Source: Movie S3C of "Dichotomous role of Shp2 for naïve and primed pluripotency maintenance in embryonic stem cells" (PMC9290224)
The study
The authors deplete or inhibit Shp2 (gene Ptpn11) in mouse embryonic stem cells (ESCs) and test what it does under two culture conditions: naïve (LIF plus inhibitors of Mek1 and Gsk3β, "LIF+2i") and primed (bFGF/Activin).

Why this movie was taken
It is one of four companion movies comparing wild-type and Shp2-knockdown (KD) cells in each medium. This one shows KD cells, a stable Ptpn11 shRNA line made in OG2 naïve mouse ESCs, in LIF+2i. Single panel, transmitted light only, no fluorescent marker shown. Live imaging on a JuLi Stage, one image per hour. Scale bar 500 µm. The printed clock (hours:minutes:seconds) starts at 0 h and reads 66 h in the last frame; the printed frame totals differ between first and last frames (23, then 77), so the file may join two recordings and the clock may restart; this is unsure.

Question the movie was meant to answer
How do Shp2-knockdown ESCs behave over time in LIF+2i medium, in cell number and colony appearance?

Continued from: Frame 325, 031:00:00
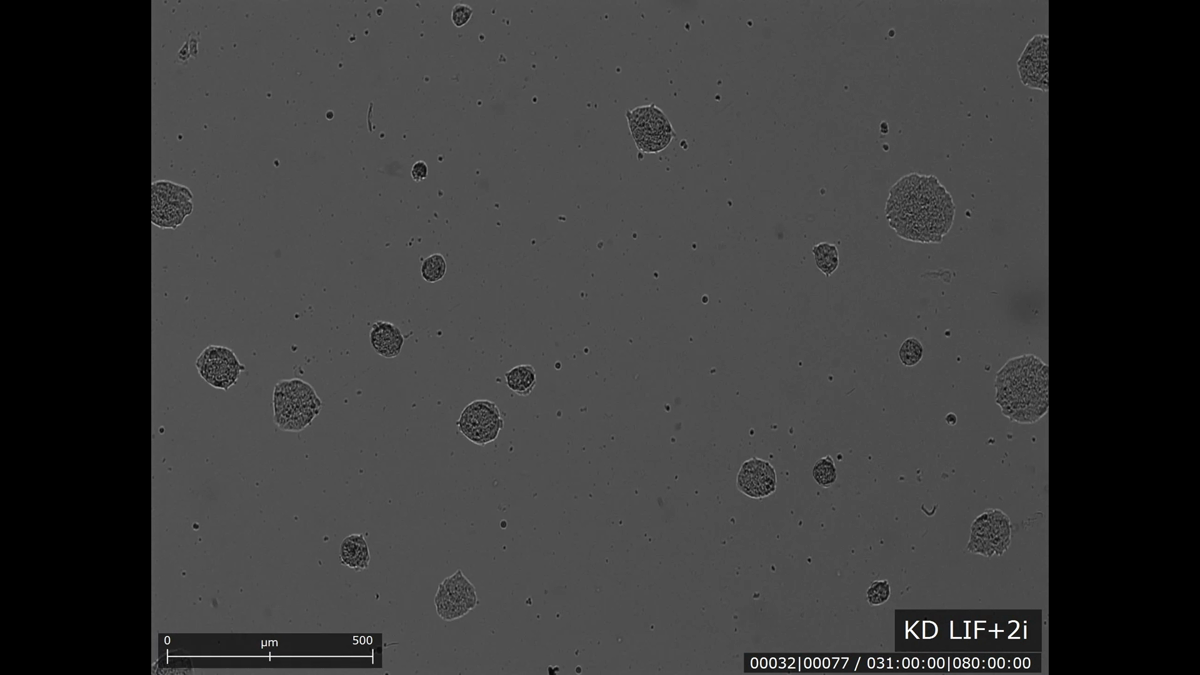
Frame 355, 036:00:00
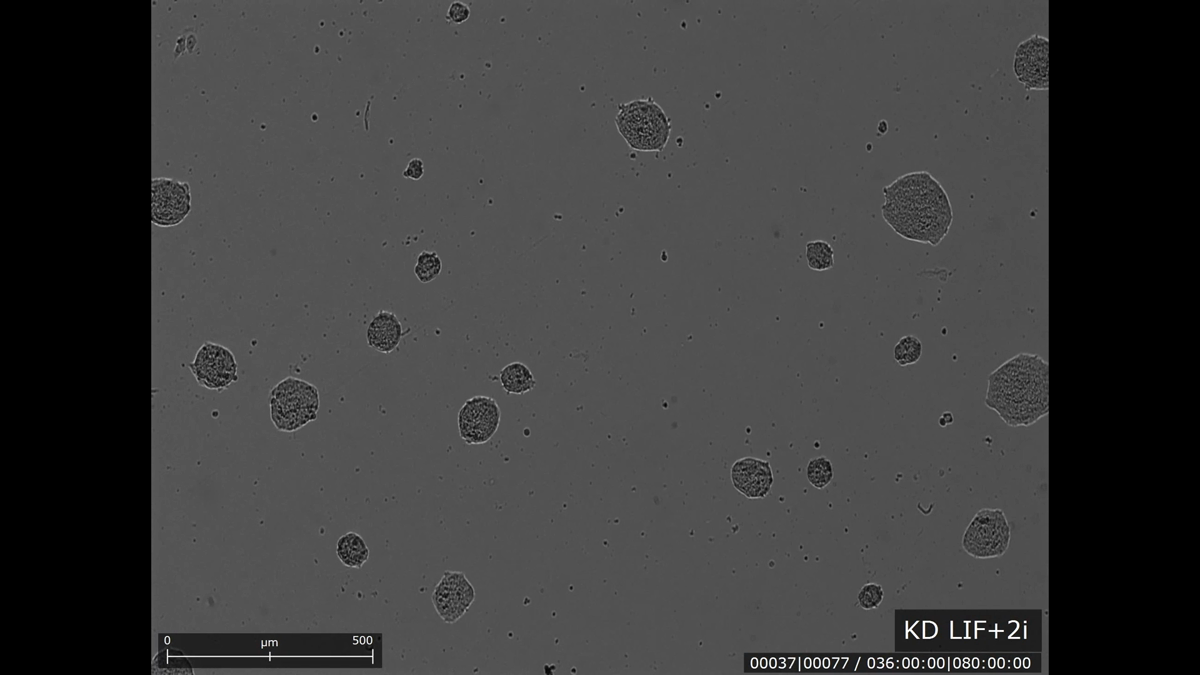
The colonies stay anchored after the disturbance and largely regain smooth margins, so they were neither stripped off nor killed by it. The ragged flat colony nearest the far edge smooths within about an hour, and the two largest lose most of their fine serration over two to four hours, leaving broad corners. Edge cells probably relaxed and re-spread between adhesion points, with cortical tension and cell–cell adhesion straightening the boundary. Two smaller colonies draw in their points and become round by about 34 h.

Growth is uneven. One mid-sized colony turns angular, then rounds up about 25–30% larger, whereas the two largest gain only around 5–10% in area, less than in the 5 hours before the disturbance. Reduced edge spreading or thickening could explain this without slower division, since cell number is not resolved.

A tiny round body opens into three beads by 33 h, too fast for successive divisions, so it is loosening or fragmenting. No established colony is lost or clearly domed.

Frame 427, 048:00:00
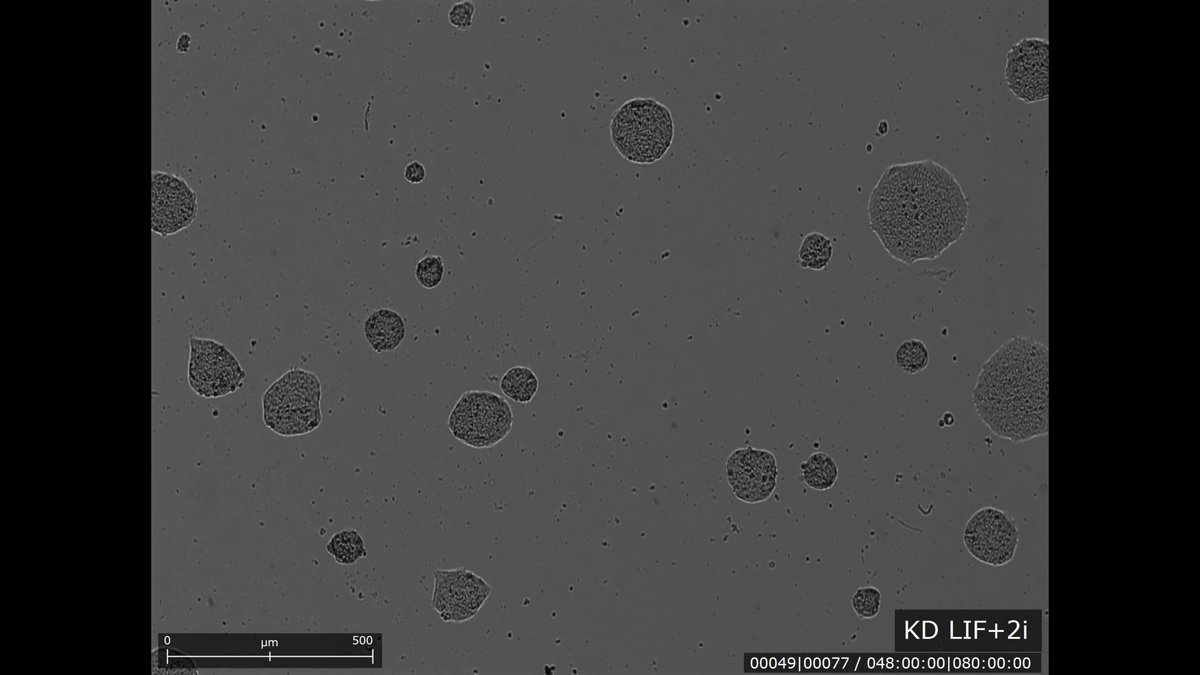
The colonies have resumed vigorous, uneven expansion, so the slowdown after the disturbance was temporary. The two largest sheets widen steadily, the fully visible one reaching about 245 µm across. Its area roughly doubles in 12 hours, compatible with about one ESC cycle if thickness holds, though flattening may add to it. Several mid-sized colonies gain about 35–80%, while some small, compact ones gain only 10–20%. Those may be thicker or contain slower-dividing cells; area alone cannot tell.

Many margins become round and smooth, as expected when cortical tension and cell–cell adhesion outweigh local protrusion. Two colonies stay changeable: one rounds by about 40–42 h, then draws out a point by 48 h, while another repeatedly shifts its corners. One expanding colony now nearly meets its neighbour.

The separate thin cells near the field's corner gather into a compact unit by about 42 h, while one bead of the three-bead group becomes ring-like, possibly swelling and dying. All colonies persist, and the largest still look flat.

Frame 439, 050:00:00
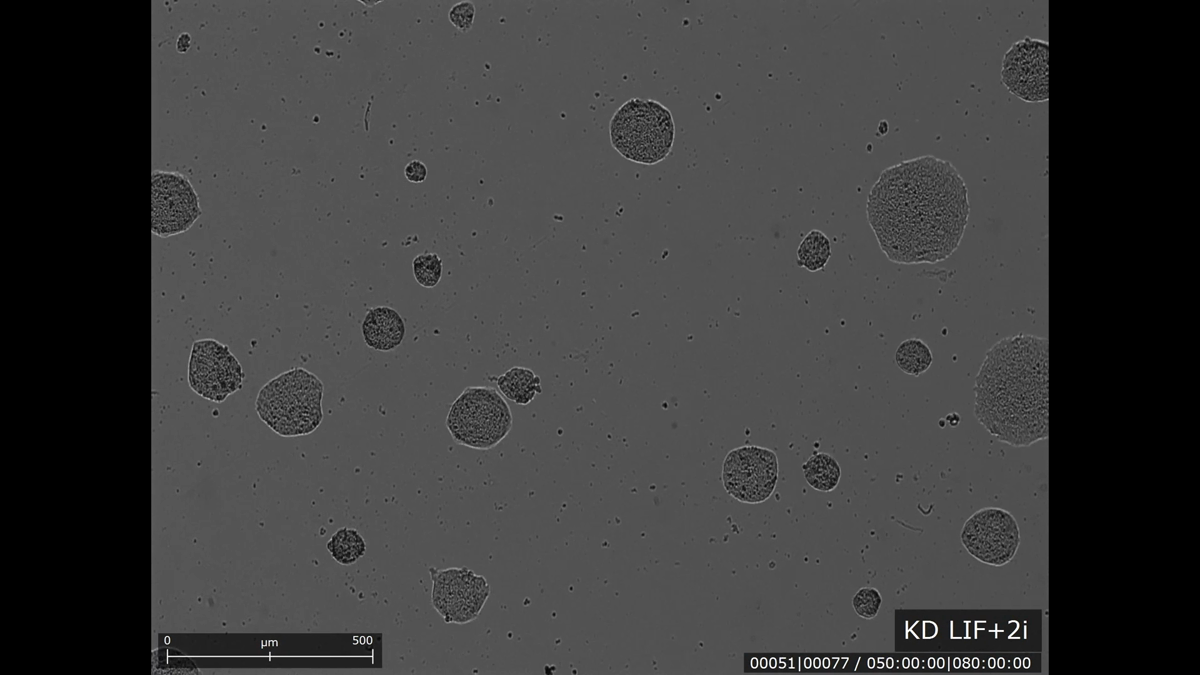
The colonies keep growing in place, with much of this two-hour change coming from edge remodelling. The largest fully visible sheet gains about 10% in area, a pace similar to the preceding hours. The indented colony gains about 15%, pushing its convex side outward while its notch remains. That is rapid for growth by division alone, so spreading probably adds to it.

The teardrop colony draws in its point progressively and keeps rounded cells along the opposite side, consistent with release of a adhesion point under cortical tension. The small colony beside its larger neighbour was smooth at 48 h, bulges at one edge by 49 h and carries several rounded cells at 50 h. These may be mitotic, loosening or blebbing; the colony's body remains intact. The gap to the neighbour is very narrow, but fusion is not evident.

The ring-like bead persists to 49 h, then becomes a cluster of small beads. Apoptotic fragmentation would fit, but earlier units recovered from similar beading, so death remains unproven.

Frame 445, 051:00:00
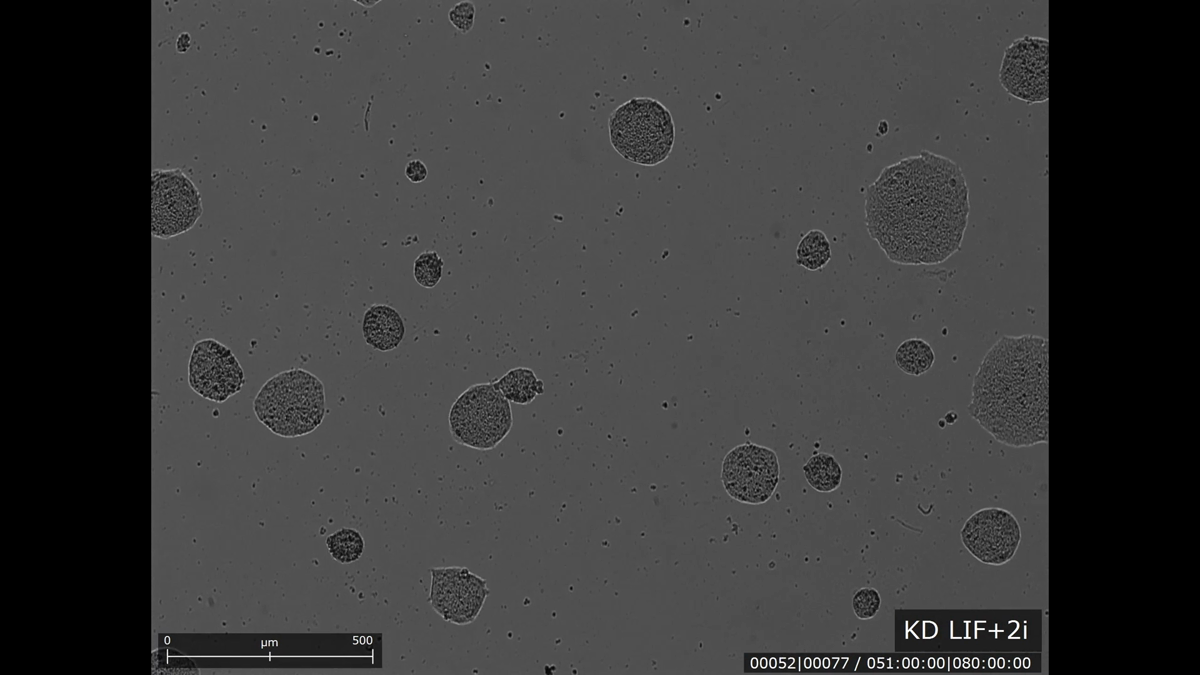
Two neighbouring colonies have joined, the first contact between established colonies here. The larger one, round at 50 h, is drawn out toward its smaller partner, and one continuous margin now runs over a short neck between them, while its opposite side pulls in slightly. Most likely, rounded cells in the gap touched, formed cadherin junctions (E-cadherin in other ESC work), and actomyosin tension then began pulling the two together, as in merging cell aggregates. Simple overlap at the edges is possible, and continued rounding would support true fusion.

The indented colony fills its notch within the same hour and becomes nearly round, far too fast for division, so edge cells probably re-spread there. The angular colony near the bottom keeps its corner, with a straighter, slightly concave side, as if under tension between adhesion points. The largest sheet advances modestly.

The bead cluster gathers again around a bright centre, weakening my apoptotic-fragmentation reading.

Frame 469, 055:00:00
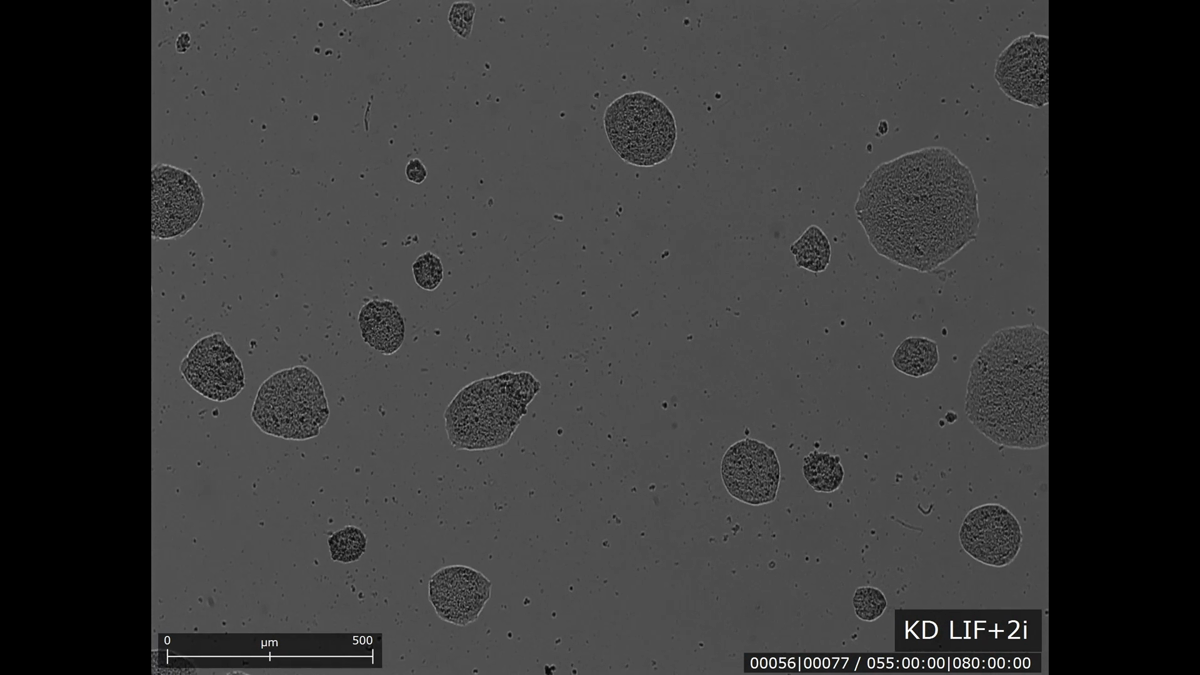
The two touching colonies have now truly fused, so simple overlap at their edges, which I left open at 51 h, looks unlikely. The neck widens sharply within the first hour. By 53 h the pair forms one tapered body, and by 55 h only a shallow notch remains on one side. This fast-then-slow course fits cadherin junctions zipping the boundary while actomyosin tension shortens the exposed margin. The smaller partner's coarser, darker texture stays at the tip, so the cells have joined but probably mixed little.

Growth continues alongside. The largest fully visible sheet gains roughly 25–30% in area, reaching about 300 µm across, and several mid-sized colonies gain around 20%, compatible with ongoing division plus some spreading. Compact small colonies again barely enlarge.

The angular colony near the bottom loses its corners by 54–55 h, probably releasing adhesion points, while a small colony near the largest sheet draws out a new point. No established colony is lost.

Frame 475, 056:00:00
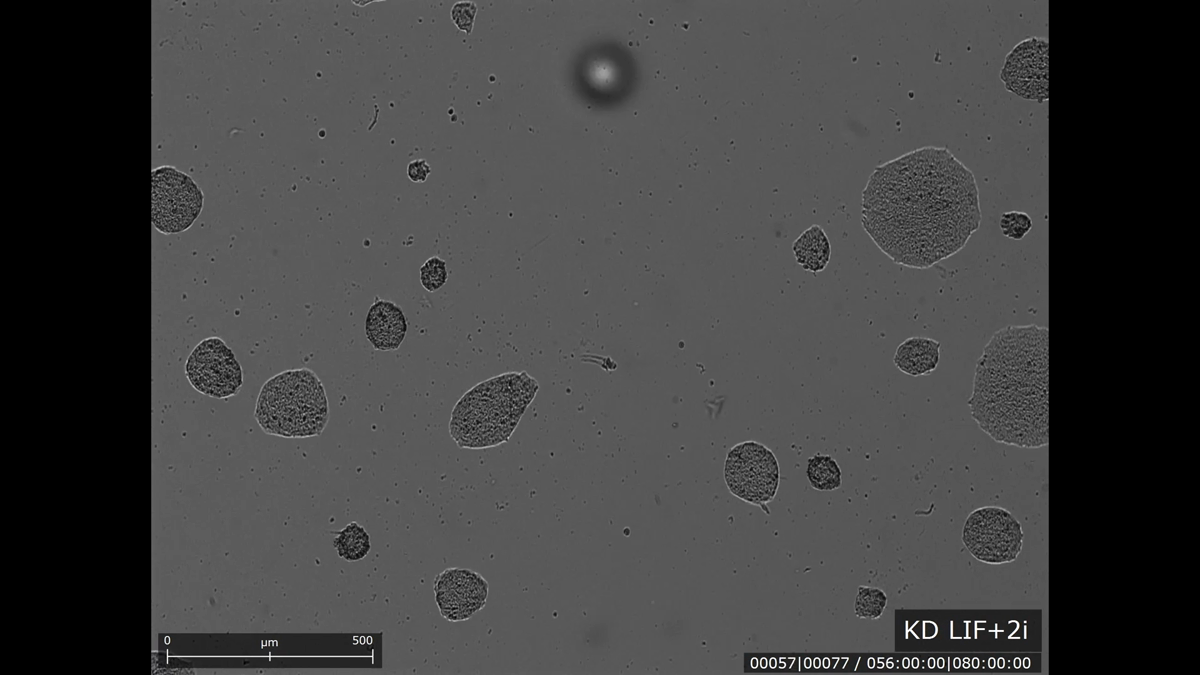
The culture has probably been disturbed again, as at 31 h, and one established colony has lost its hold. The smooth, round colony above the fused pair, about 175 µm across, disappears within the hour and leaves no obvious cells behind. It most likely peeled off whole, its cell–cell adhesion outlasting its grip on the substrate. Much of the loose debris and three small beaded clusters vanish too, which points to medium replacement or flow and away from spontaneous death. A compact cluster now beside the largest sheet probably washed in and settled. The large out-of-focus sphere may be a bubble; a floating aggregate is less likely.

The remaining colonies stay attached but contract: the largest sheet loses roughly 5–10% in area and its margin becomes finely serrated, as if actomyosin tension pulled edge cells in between adhesion points. The fused pair loses its last notch, completing a smooth teardrop. This colony loss reflects weak anchorage under flow, and cannot be attributed to Shp2 depletion.

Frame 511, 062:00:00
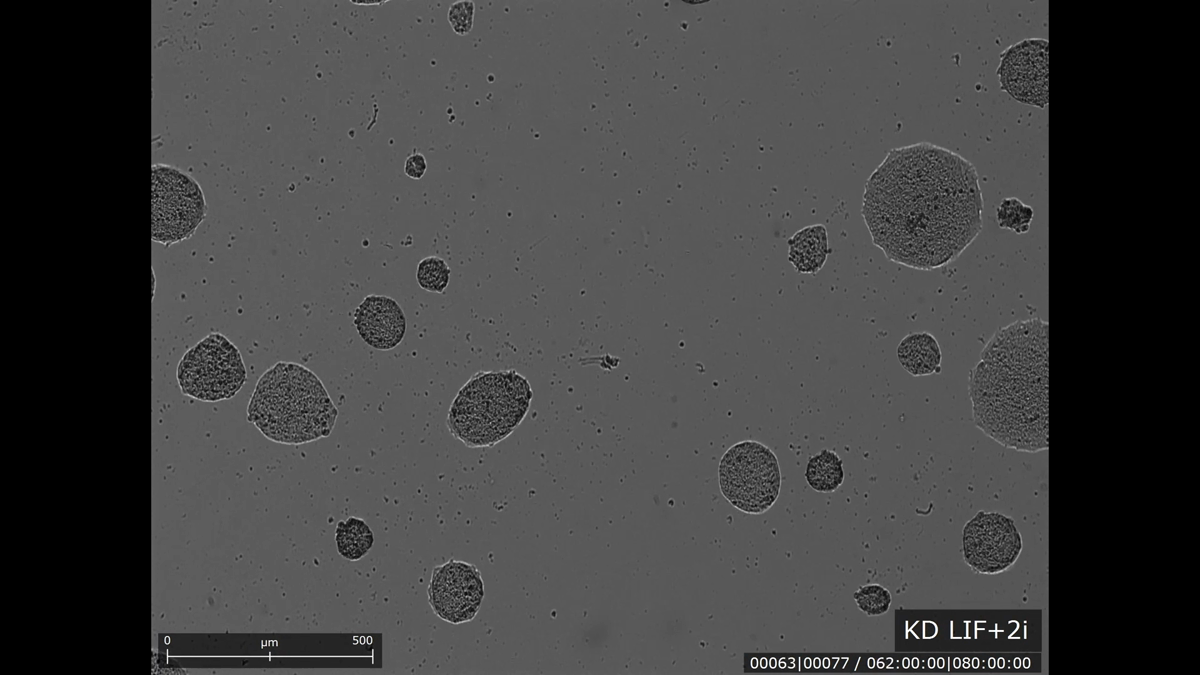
The colonies recover from the second disturbance as from the first: every anchored one persists, and those that had drawn in widen again. Several mid-sized colonies gain about 30–40% in area over 6 hours, but much of this restores what they lost at 56 h. Compared with their size just before the disturbance, most are only about 0–20% larger. Renewed spreading therefore accounts for much of the gain, and net growth is slower than before the disturbance; thickening could hide some division. The largest sheet gains only about 5–10%, and the smallest unit none. The pair nearest the field's edge now leaves only a narrow gap and has not joined.

The fused colony keeps pulling in its taper, becoming an oval by 62 h. That continued rounding supports true fusion, probably driven by actomyosin tension at the free margin. Another colony draws in its tail early and then enlarges smoothly.

Inside the largest sheet, a coarse, dark patch emerges around 60–61 h and strengthens. Cells may be piling up as crowding turns growth upward, a possible start of thickening, but local death or settled debris would look similar. The washed-in cluster remains lobed and does not spread. The large sphere drifts away, confirming that it was unattached.

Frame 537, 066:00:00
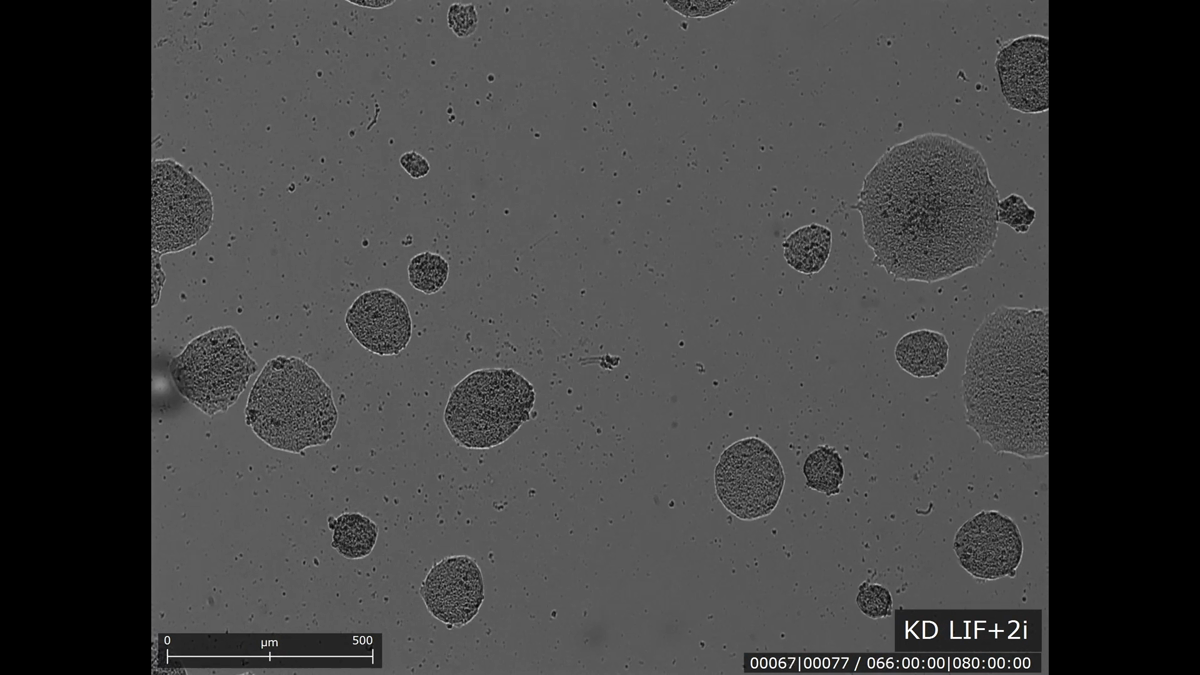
The colonies have entered a fast expansion phase, with spreading now adding to proliferation. The largest sheet, nearly stalled over the previous six hours, gains roughly 35–40% in area in four and reaches about 350 µm across. Division alone would need a doubling time near 8–9 hours, short for ESCs, so renewed edge advance probably contributes. Some mid-sized colonies gain around 50%, while the smallest barely grow.

The sheet's dark patch broadens into a graded central shadow. That favours thickening over local death or debris: the middle may be piling up while the rim stays thin, an early and shallow form of doming. Focus could exaggerate it. The largest wild-type sheet in the companion movie has a similar dark centre at this hour, so the change probably goes with colony size and is not peculiar to knockdown.

By 66 h the sheet's margin meets the washed-in cluster and is drawn to a point there, suggesting adhesion, although fusion is not established. The close pair still keeps its gap, even as one partner turns angular and sends a corner toward the other. The fused colony rounds further, and no established colony is lost. Shp2-depleted ESCs thus sustain growth in LIF+2i, but they cover only about 14% of the field, against about 46% for wild type at the same clock time.

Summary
Mouse ESCs in LIF+2i are known from other work to self-renew through LIF–Stat3 and β-catenin while Mek1 inhibition blocks Erk. Shp2 normally feeds Ras–Erk, and Shp2-null ESCs show raised Stat3 phosphorylation after LIF and impaired differentiation [PMC3924847]. 2i may therefore partly substitute for its loss; no pathway is reported here.

In the first recording (0–17 h), about two dozen scattered founders attached unevenly, repeatedly rounded and re-spread, and did not increase in number; two pairs joined. The clock then restarted after an unknown gap. From 1 to 25 h, the founders enlarged in place into colonies. Growth was interrupted at 30–31 h and 55–56 h, probably by medium changes, since the wild-type movie is disturbed at the same hours. At the first, a small cluster was cut back to two cells, which later regathered. At the second, an established round colony and a few small clusters disappeared, most likely detached. Survivors smoothed their margins and grew again. Two neighbours joined at 51 h and rounded into one oval by 62 h. The largest complete sheet grew from roughly 170 µm across at 31 h to 350 µm at 66 h, about a fourfold area gain, and developed a dark centre from 60 h.

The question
Shp2-depleted ESCs survive, stay in place and build separate, mostly round, smooth colonies in LIF+2i, but they spread over far less surface than wild type. From 1 to 66 h of the second recording, covered area rises about 8.5-fold here (1.6 to 14% of the field) and about 20-fold in the wild-type movie (2.3 to 46%), corresponding to area doubling in about 21 and 15 hours. Wild-type colonies are broader, with more ragged margins, and many merge; knockdown colonies stay smaller, rounder and denser-looking, with one clear fusion of established colonies. A second pair of movies in the same medium shows the same contrast. Cell number cannot be counted, so slower division, less spreading and thicker colonies could each explain the deficit. These are single fields, and knockdown level and pluripotency are not reported in this movie. The difference is therefore associated with the knockdown line, but a direct effect of Shp2 loss needs rescue.

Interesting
1. Starting size largely sets final size. Among a dozen colonies followed from 1 to 66 h, initial and final size keep nearly the same rank, while fold growth is mostly 5–10 whatever the start; the largest complete sheet, about 15-fold, is the exception. Larger starting cell number, better adhesion or uneven knockdown could explain this. The pattern is fairly clear, the cause unknown. Track single plated cells with a nuclear reporter, then stain for Shp2.

2. Colonies fuse like cohesive tissue. The pair joined at 51 h and rounded over about 11 hours, and their textures stayed distinct at least to 55 h. Cadherin adhesion and cortical tension probably drive this; fusion is quite certain, the mechanism is not. Mix two labelled lines and inhibit myosin or block E-cadherin.

3. Knockdown colonies are the more compact ones. Wild-type cells in the same medium make broader, looser sheets, so flatness is not a knockdown trait, and Shp2 loss may tip the balance from matrix adhesion toward cell–cell cohesion. In other cells the Shp2 N-SH2 domain associates with focal adhesions [PMC4683442]; a firmer naïve state or slower division are alternatives. The contrast is clear in two movie pairs, the cause is not. Compare wild-type, knockdown and rescued colonies by confocal height, nuclear counts and paxillin staining.

